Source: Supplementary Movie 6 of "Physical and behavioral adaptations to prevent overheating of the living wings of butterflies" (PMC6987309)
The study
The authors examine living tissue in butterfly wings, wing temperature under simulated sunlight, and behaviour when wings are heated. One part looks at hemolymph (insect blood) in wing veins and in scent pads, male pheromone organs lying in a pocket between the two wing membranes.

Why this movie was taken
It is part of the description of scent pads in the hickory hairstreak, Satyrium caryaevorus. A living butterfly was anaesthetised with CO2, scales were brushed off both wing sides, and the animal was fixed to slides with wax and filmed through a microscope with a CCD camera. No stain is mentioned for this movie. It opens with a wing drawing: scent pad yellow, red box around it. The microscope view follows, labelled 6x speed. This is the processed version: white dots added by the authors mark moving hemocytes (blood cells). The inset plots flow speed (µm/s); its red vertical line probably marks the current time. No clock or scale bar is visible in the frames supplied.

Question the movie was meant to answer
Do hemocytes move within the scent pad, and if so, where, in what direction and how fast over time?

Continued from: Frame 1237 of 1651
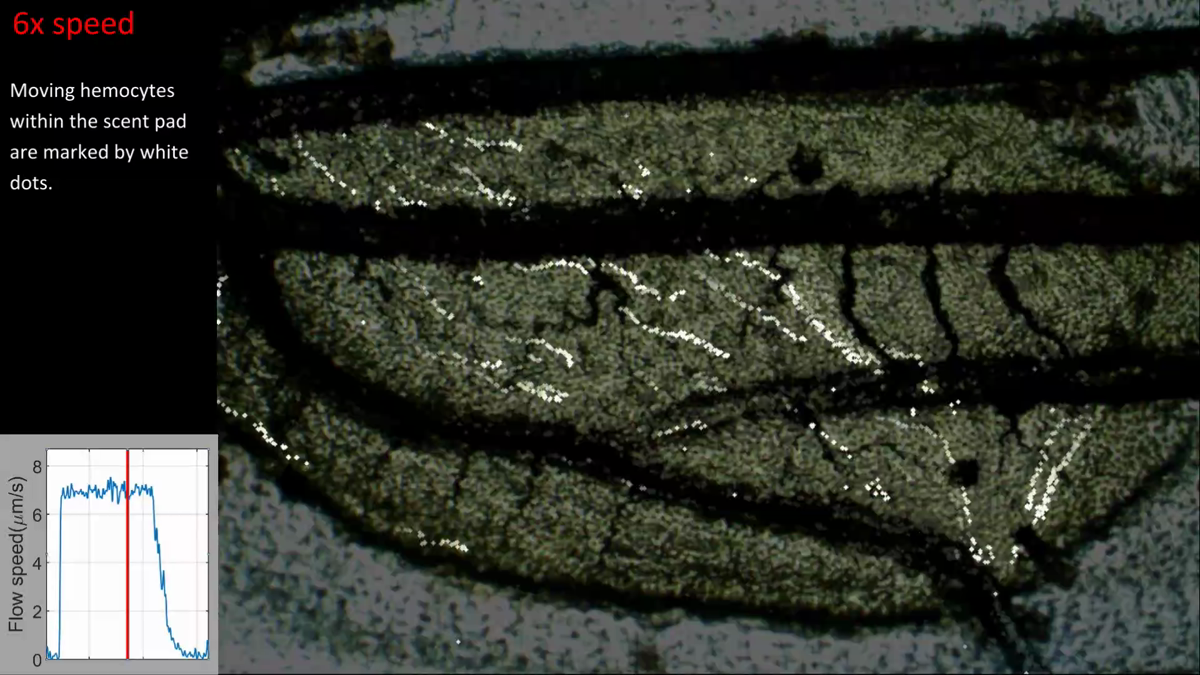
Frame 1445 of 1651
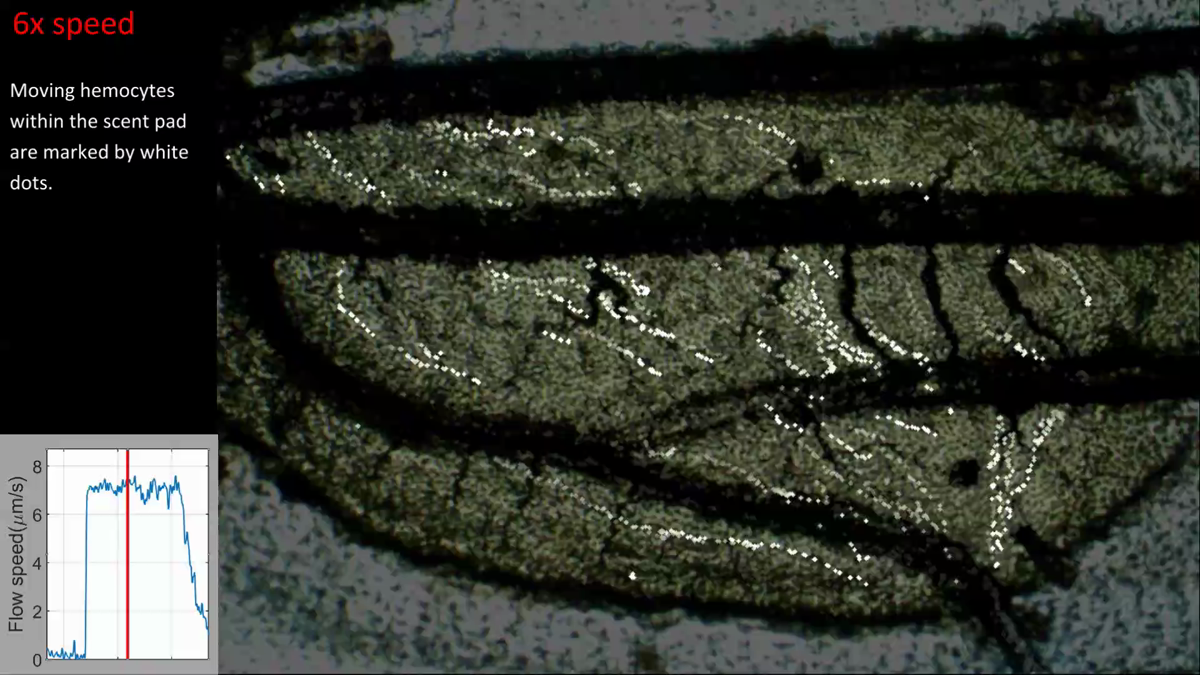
The scent pad's supply completes a third off-on cycle: flow falls from about 7 µm/s, hemocytes in every sector dwindle to a few stragglers and vanish, and after a near-zero stall all sectors restart together at the same speed. Such a repeatable plateau suggests a stereotyped drive through stable channels, with CO2 failure unlikely.

Hemocytes also fill in the routes. Cells enter each bay between the fine branches of the middle sector, including one beyond the outermost branch, supporting seepage along the vein's length. In the far-border strip, a long track now runs beside the vein toward the outlet, so this strip is perfused too, if intermittently. No route reverses.

The rhythm is less regular than the speed. This fall plus stall takes only about 100 frames, against about 145 in the cycle before, while the plateau changes little; the new plateau is set on the plot to last about one and a half times this pause. The pump therefore seems to run for a fairly fixed time and rest for a variable one. A pump with its own intermittent bursts, or a heart that feeds the wing in only one beating direction, could both do this; neither is in view.

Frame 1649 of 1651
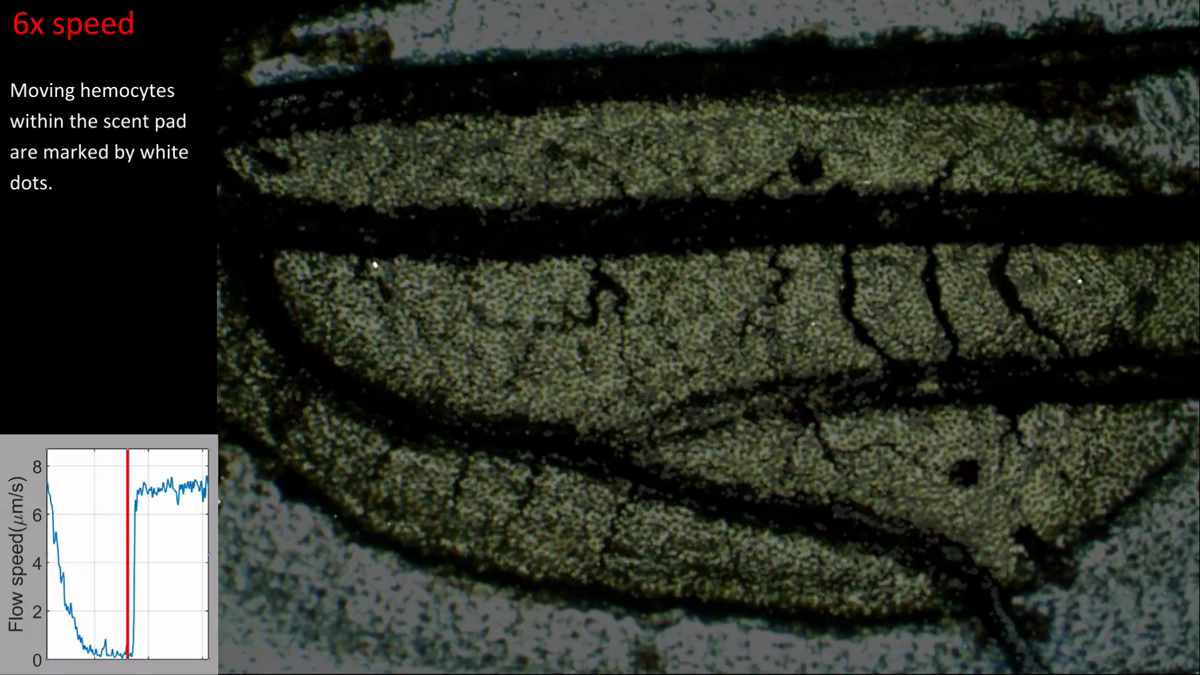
The scent pad's perfusion ends the movie in another stall, so its supply is pulsed rather than continuous. Flow first holds near 7 µm/s while hemocytes keep crossing the middle sector and converging on the forked sector's outlet. The far-border strip loses most of its tracks before the fall, suggesting that few cells happened to arrive there rather than that drive failed. Speed then drops steeply and tails off to about 0.2 µm/s. By the end only a few isolated marks remain, and the residual speed may be little more than tracking error.

The slowing flow reveals how cells leave. One hemocyte track in the forked sector runs up to the vein edge, crosses onto the vein and continues along it toward the outlet, and another runs straight from the tissue into the leaving vein. Still later, with the pad's speed already near 0.3 µm/s, marks keep advancing outward along the leaving vein. Vein flow there thus outlasts flow in the tissue, at least briefly, as might happen if the vein offers less resistance or drains other tissue as well.

Hemocytes thus do move within the pad, one way along lasting channels, and drain into this vein. Shared stalls without reversal favour an intermittent common drive over clogging or tidal flow. Suction at the outlet is the better guess, because a wing heart draws hemolymph from this corner of the pad in the authors' companion footage of Parrhasius m-album; no pump is visible here. The plot predicts an abrupt restart just ahead, but this footage stops before showing it.

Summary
The scent pad is a living organ perfused from the wing veins. In the authors' map (frame 265), hemolymph runs outward in the veins, seeps through their sides into the pad and gathers at a vein leaving its far edge. The live footage largely supports this for the tissue and for the outlet; flow inside the other dark veins is harder to see. In frames 273–709, which ran in near real time judging by the plot's time marker, marked hemocytes crossed the pad between the veins at about 7 µm/s. After a scene break, the 6x footage opened in a stall near zero (821). Flow then restarted abruptly three times (near 852, 1134 and 1383), each time returning to about 7 µm/s, and fell back more gradually, ending in another stall (1649). One cycle takes about 250–280 frames, or about a minute if the video plays at 25–30 frames per second; the authors' supplement also gives about one cycle per minute. All main sectors stopped and restarted nearly together, with no visible reversal. An intermittent shared pump is therefore likely, but none is visible in this field.

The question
The movie clearly answers whether and where hemocytes move: they pass through the pad's own tissue, in all the main sectors, with sparser traffic in the far-border strip (273–709, 1029–1445). They run obliquely from the leading-edge side toward the rear and outer margin, and in the forked sector they converge on the outlet from both sides (481, 689). Speed alternates between about 7 µm/s and nearly zero (821, 1029, 1237, 1445, 1649). Drainage is seen directly while flow slows: marked cells pass from the forked sector into the leaving vein and travel outward along it (994–1015, 1540–1597). The answer is partial for entry from the supplying veins, because cells cannot be followed inside their dark walls, and for the cause of the pulses. Tracks and speeds depend on the authors' marking of one CO2-treated animal.

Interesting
First, flow stops in all sectors together without reversing. The pump may pull rather than push: in companion footage of Parrhasius m-album, a wing heart beats at the corresponding corner of the pad, captioned as drawing hemolymph through it, and wing circulation in both species is classed as one-way, unlike tidal flow in Vanessa cardui (PMC10036482). I am fairly confident of a shared drive, and moderately of suction at the outlet; what switches it on and off, perhaps heartbeat reversal, is open. Filming the tissue just beyond the outlet, the dorsal heart and the pad together, with and without CO2, would test this.

Second, restart takes about 9 frames, whereas the fall takes roughly 35–55 and tails off, and cells in the leaving vein briefly keep moving when the pad has almost stopped (1588–1597). Pressure may even out slowly through narrow tissue spaces after pumping ends. The asymmetry is clear and repeats, but this cause is a moderate guess, since the pump itself could wind down slowly. Pressure recordings at the wing base and outlet, compared with speed in the pad, would separate these.

Third, hemocytes reuse routes beside fine dark branches, probably tracheae. Lasting channels might bring oxygen and hemolymph to the same secretory cells. Route reuse is well supported; the branches' identity and role are not. Electron microscopy or micro-CT, plus injected fluorescent tracer, could map channels, tracheae and vein openings.

